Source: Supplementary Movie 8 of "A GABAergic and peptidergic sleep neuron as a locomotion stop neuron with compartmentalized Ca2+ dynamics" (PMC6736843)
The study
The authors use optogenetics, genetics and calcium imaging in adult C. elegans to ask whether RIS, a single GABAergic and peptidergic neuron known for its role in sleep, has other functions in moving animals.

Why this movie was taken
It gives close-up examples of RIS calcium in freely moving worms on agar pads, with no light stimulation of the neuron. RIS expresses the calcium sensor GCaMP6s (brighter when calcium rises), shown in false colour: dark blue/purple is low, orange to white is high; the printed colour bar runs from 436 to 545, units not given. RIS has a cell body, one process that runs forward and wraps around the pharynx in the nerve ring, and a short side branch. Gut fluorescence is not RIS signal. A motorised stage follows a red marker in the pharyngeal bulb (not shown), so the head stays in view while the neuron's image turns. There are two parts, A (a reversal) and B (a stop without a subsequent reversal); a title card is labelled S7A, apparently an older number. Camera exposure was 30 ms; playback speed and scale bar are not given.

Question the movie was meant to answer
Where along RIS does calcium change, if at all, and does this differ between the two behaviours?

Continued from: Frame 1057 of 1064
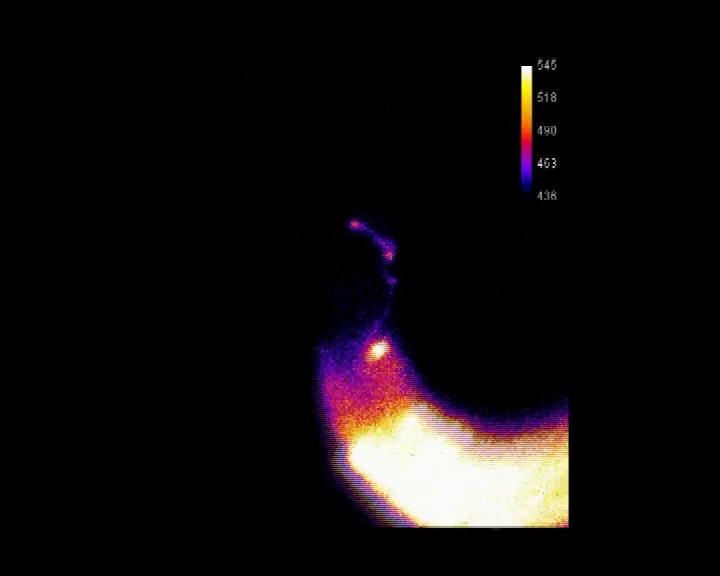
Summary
RIS is one interneuron whose compartments can carry different calcium signals, probably because synaptic inputs open calcium channels locally. In the wiring diagram its inputs include RIM and PVC, neurons tied to backward and forward crawling (PMC7053779). Local calcium could then release GABA or peptides at different targets, though release was not measured.

In part A, the worm first crawled forward, head leading gut. As the body settled into a nearly fixed posture, dim neurites brightened along their whole visible length (frames 157–208). Ring and bend fluctuated through frame 340, and calcium stayed high until a swing near frame 440. The ring stretch then faded. Around frames 493–559 the front retraced the path of the gut, suggesting a reversal. By frame 616 the ring was near its starting level, but the patch nearest the cell body was still clearly above its own.

In part B, the ring stayed dim through a forward bending cycle, then brightened about threefold by frame 931 as bending slowed. The branch rose less, peaked near frame 939 and was back to its starting level by about frame 960. The ring faded more slowly, to rest by about frame 1036, while the worm crawled forward through deep bends.

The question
The movie answers this partly. Calcium changes in the neurites, and the two parts differ most in how the branch behaves. In part A the patch nearest the cell body rises strongly and outlasts the ring into the apparent reversal. Its position matches the branch labelled in another recording from this study, so it is probably the branch. In part B the ring dominates: the branch gains roughly 40% as much signal, then loses it before the ring does. This fits the authors' contrast in direction, but "inactive" is too strong for the first frames after onset, and suppression below baseline was not visible.

In neither part does the neurite rise clearly come before the slowing. Part B showed slowing at the end of a swing rather than a clear full stop. The cell body was near the display limit, and the parts use different colour scales, so only changes within a part can be compared. One example of each behaviour cannot show that branch activity causes reversal; in that other recording the branch also brightened once during fast forward crawling.

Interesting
First, the order of decay flips: the branch outlasts the ring in part A (frames 472–616) but drops first in part B (frames 939–960). The branch may receive longer excitation before reversals and inhibition when none follows. Confidence is moderate, because tilt and focus could contribute. Volumetric imaging with a calcium-insensitive reference fluorophore in RIS would test it.

Second, the ring's two ends were brightest in part B before, during and after the event (frames 815–1057). This probably reflects more sensor, or a process seen end-on, more than local activity. Confidence is moderate. Imaging GCaMP alongside a presynaptic marker and a membrane marker would separate these.

Third, RIS calcium and stillness were only loosely coupled: part A's body was nearly straight around frame 600 with little ring calcium, and part B's ring was still bright when fast turning resumed near frame 940. RIS may help start slowing without maintaining it, or GCaMP6s may simply lag. Confidence is moderate for the mismatch and low for its cause. Recording absolute velocity with a faster sensor, and silencing RIS briefly at different phases of slowing, would test this.

